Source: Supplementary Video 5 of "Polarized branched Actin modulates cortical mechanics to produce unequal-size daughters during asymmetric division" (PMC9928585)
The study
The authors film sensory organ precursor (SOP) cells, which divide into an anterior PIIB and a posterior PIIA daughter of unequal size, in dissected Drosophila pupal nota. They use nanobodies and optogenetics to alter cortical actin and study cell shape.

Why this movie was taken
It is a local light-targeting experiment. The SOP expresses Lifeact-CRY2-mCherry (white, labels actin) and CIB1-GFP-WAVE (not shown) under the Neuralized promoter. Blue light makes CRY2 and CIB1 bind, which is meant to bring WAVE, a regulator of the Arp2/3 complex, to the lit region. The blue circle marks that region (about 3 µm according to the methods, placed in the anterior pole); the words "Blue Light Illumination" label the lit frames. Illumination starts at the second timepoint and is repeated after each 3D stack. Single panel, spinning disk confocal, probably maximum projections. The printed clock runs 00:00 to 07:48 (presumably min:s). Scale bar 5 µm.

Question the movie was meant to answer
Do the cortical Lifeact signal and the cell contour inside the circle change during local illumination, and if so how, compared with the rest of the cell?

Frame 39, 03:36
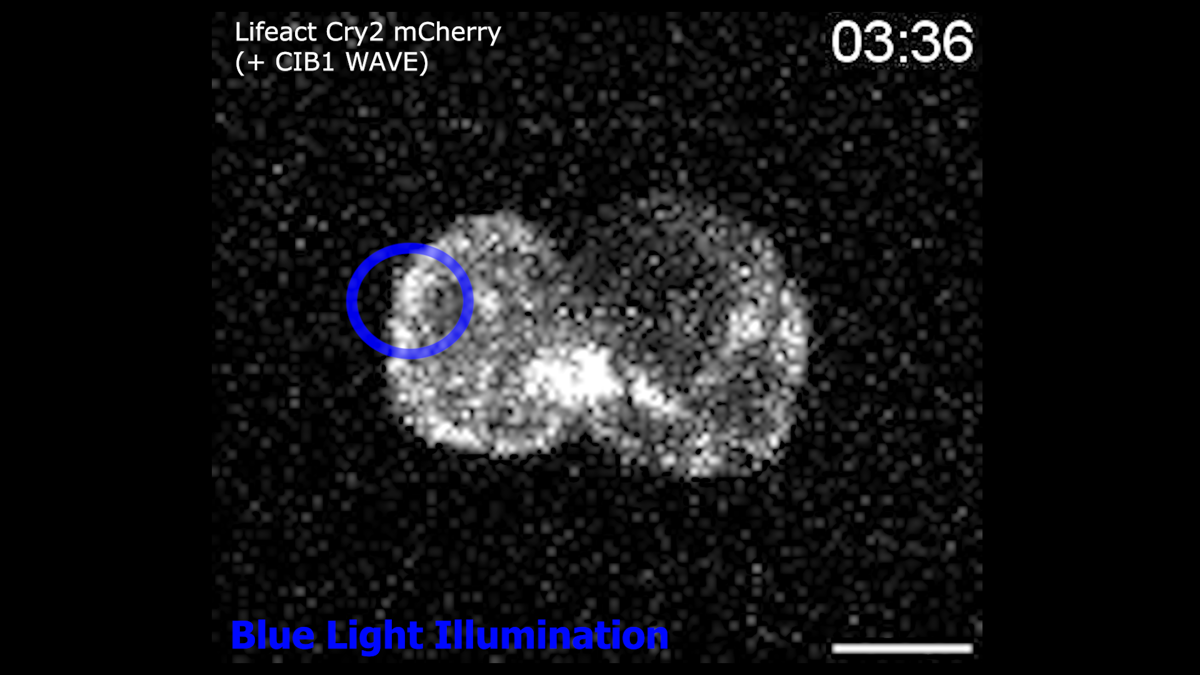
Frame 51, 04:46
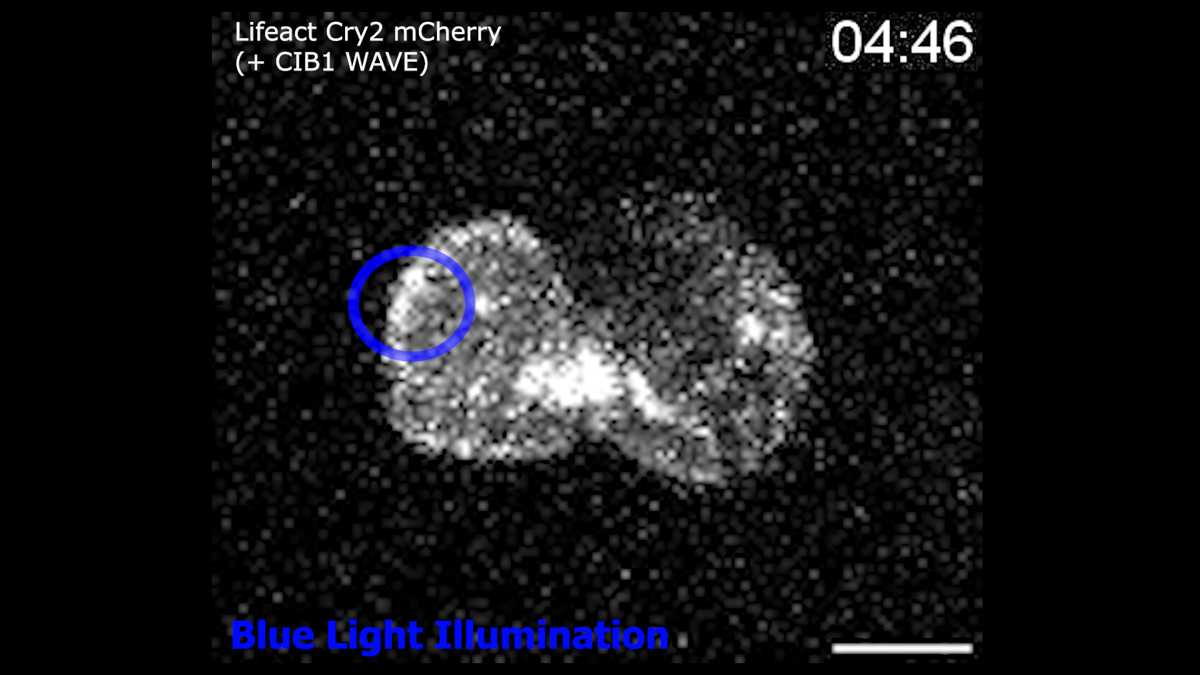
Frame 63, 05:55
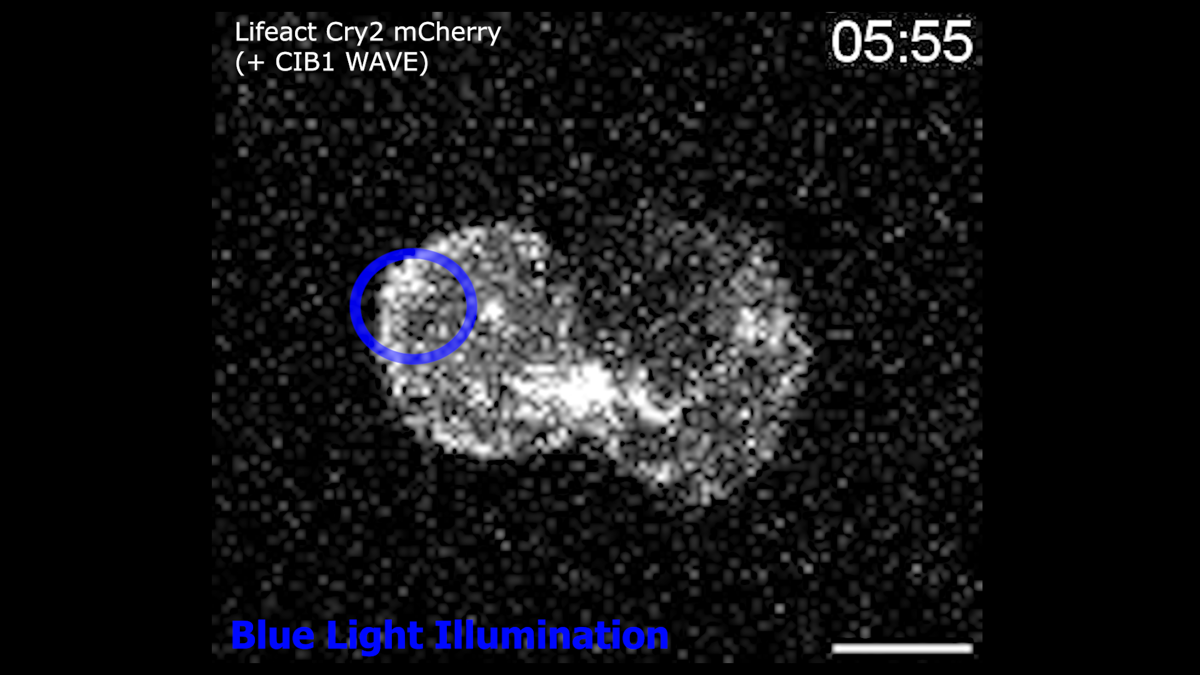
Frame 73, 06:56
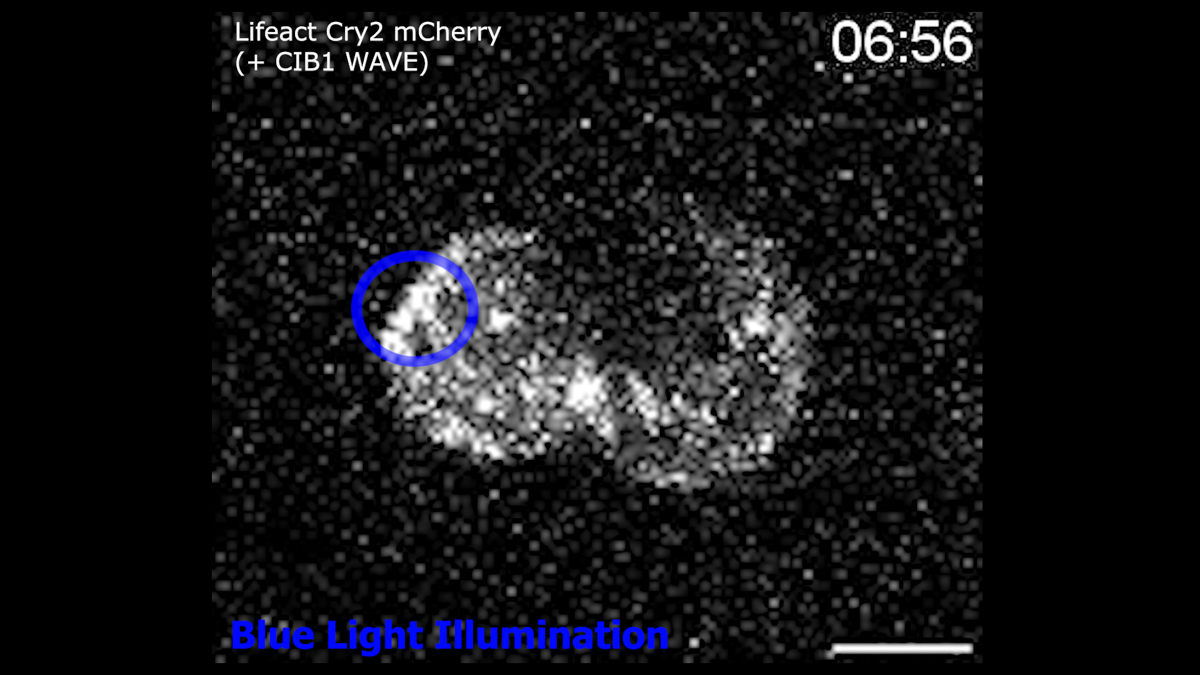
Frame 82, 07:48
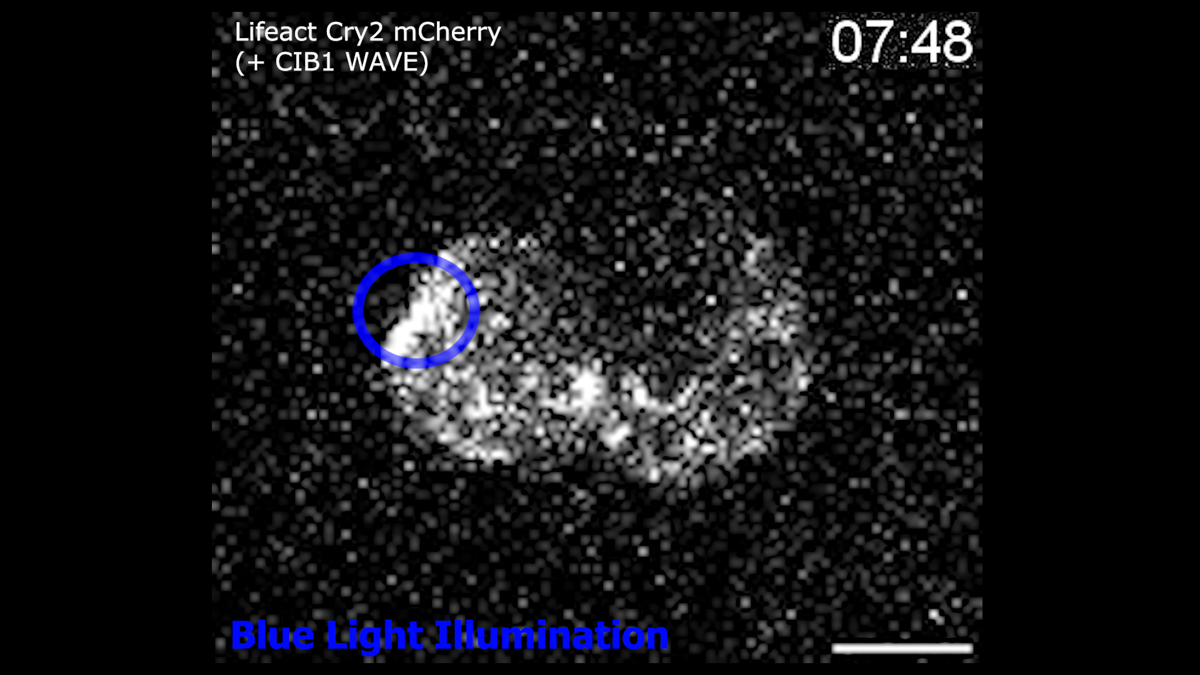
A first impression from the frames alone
Light-associated actin band thickens inward and its outer edge becomes a straight facet about as long as the circle's chord. Frames: from 06:12-06:38 Lifeact condenses into a continuous band; from 06:56 to 07:48 the band broadens toward the cytoplasm, while the membrane straightens and withdraws instead of protruding. The bright band ends close to the two borders of the circle. Known: WAVE-Arp2/3 at a free edge often drives protrusion. Inference: filaments anchored through Lifeact on existing actin may build a network facing inward, giving a stiff plate under the membrane rather than a pushing front. A daughter tilting out of the imaged depth, or an en face view of cortex, could mimic both the thickness and the facet, and the adjacent unlit rim also withdraws.

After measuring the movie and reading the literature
Lit actin band brightens while cell edge flattens
In the one dividing fly cell filmed here, the actin label brightened where a small patch was lit, while the cell edge inside the lit circle went from curved to nearly straight and moved inward; the authors already report the brightening and flattening, averaged over eight experiments.

When a sensory organ precursor divides, its posterior daughter carries a thicker, richer actin cortex and ends up larger. Here the authors use light to bring WAVE, an activator of branched actin, to a small patch of the anterior pole, and ask whether actin can reshape the cell edge.

The tests that would settle cause cannot be run on this movie: there is no small-circle light-only control, WAVE channel, membrane marker, image stack or stiffness probe. What follows is one cell of one.

The described change is there. Inside the circle, curvature falls from 0.38 to 0.07 per µm, and Lifeact relative to cytoplasm rises from 1.47 to 2.04, while the lower unlit rim ends at 1.18. In the last frames the bright stretch is about 5 µm long and ends near the circle's borders. No protrusion forms; between frames 64 and 82 the lit edge retreats by 0.6-1.2 µm.

Several measurements weaken the stronger reading. The upper unlit rim also retreats, by 0.45-0.74 µm, and briefly brightens to 1.77 in frames 73-78. The flattest stretch of the rim lay in the lit sector in only 7 of 19 sampled images, and an unlit flank was already straight in frame 1. Unlit cells have straight stretches in 2 of 2 movies scanned. Width grows from 0.87 to 1.30 µm, but a quarter of band pixels are clipped, simulation leaves about 0.3 µm as real, and the unlit width measure is unstable. The change also starts near frame 25, and curvature partly recovers at frames 60-67 before the final collapse.

The best explanation remains the authors' own: recruited WAVE adds branched actin and the cortex flattens. My curvature endpoints agree with their plot of this cell, and they show the trend in eight experiments. Light-driven CRY2 clustering is the main rival; lit cells without a CIB1 partner keep a normal profile and size ratio, though not with a small anterior circle. Tilt may contribute, since the upper posterior cell fades from view.

The inference of an inward-growing stiff plate is only partly supported: absence of protrusion and slight thickening fit, but filament orientation and stiffness are unmeasured. Membrane-bound Arp2/3 networks in vesicles can also bend membranes inward (PMC5915599).

The core result is in the paper's text, Fig. 6g-j and video legend. Thickening, withdrawal and rebound were not found in what I read there and rest on one noisy projected cell.

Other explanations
1. CRY2 clustering (about 12%): lit Lifeact-CRY2 oligomerises and accumulates on or crosslinks actin without WAVE. For: CRY2 homo-oligomerises in light (PMC5601944), and the reporter is the light tool. Against: lit Lifeact-CRY2 without CIB1 fusion gives a wild-type profile and normal size ratio (Fig. 4c,d,g, n = 11; ED Fig. 6a,b, n = 8, whole cell). Those controls use a large posterior box or the whole cell, not a small anterior circle.
2. Tilt, focus or en face cortex as the whole cause (about 10%), likelier as a contributor to thickness and withdrawal. For: upper PIIA fades from the projection, and the upper unlit rim withdraws. Against: the band ends near both circle borders in the last frames; n = 8 trend in the paper. Cannot be excluded without the stack.
3. Spontaneous facet, blebbing or neighbour contact (about 8%). For: flat unlit stretches. Against: coincidence with the lit place and the actin rise; n = 8.
4. Clipping or rescaling as a contributor to width: real, about 0.1-0.17 µm of the 0.43 µm broadening in simulation; does not explain flattening.

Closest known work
PMC9928585 (source, opened, nearest): same cell, same actin rise and flattening. Left as new: only an unreplicated estimate of band thickening (about 0.3 µm in projection), withdrawal of the lit edge, and a partial curvature rebound, in 1 cell.
PMC5915599 (passages opened): Arp2/3 networks at vesicle membranes deform them outward or inward depending on capping protein; in vitro, no local light or dividing cell.
PMC5601944 (passages opened): light-driven CRY2 self-clustering; basis of rival 1.
PMC10331462 (abstract; keyword search of the text for curvature, flatten, optogenetic and stiff matched nothing): SCAR and Arp2/3 drive apical protrusions in dividing neuroblasts; related nucleator, opposite shape outcome.
PMC11236970 (not opened, abstract): branched cortex in vesicles attenuates contractility.

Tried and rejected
A chord-sagitta measure on the whole-cell contour was replaced by quadratic curvature fits, because thresholding lost the faded upper PIIA. Width on the unlit rim was tried as a control and was too unstable to use. Lead-lag gave no order of actin and shape. A facet alone as a sign of light was rejected. The scan of other movies includes flank near the furrow, so it shows that flat stretches exist, not their frequency. Six literature searches found no other report of local light-driven WAVE flattening a mitotic cortex; this is limited. The remaining call budget did not allow another measurement or a full read of the supplementary PDF.

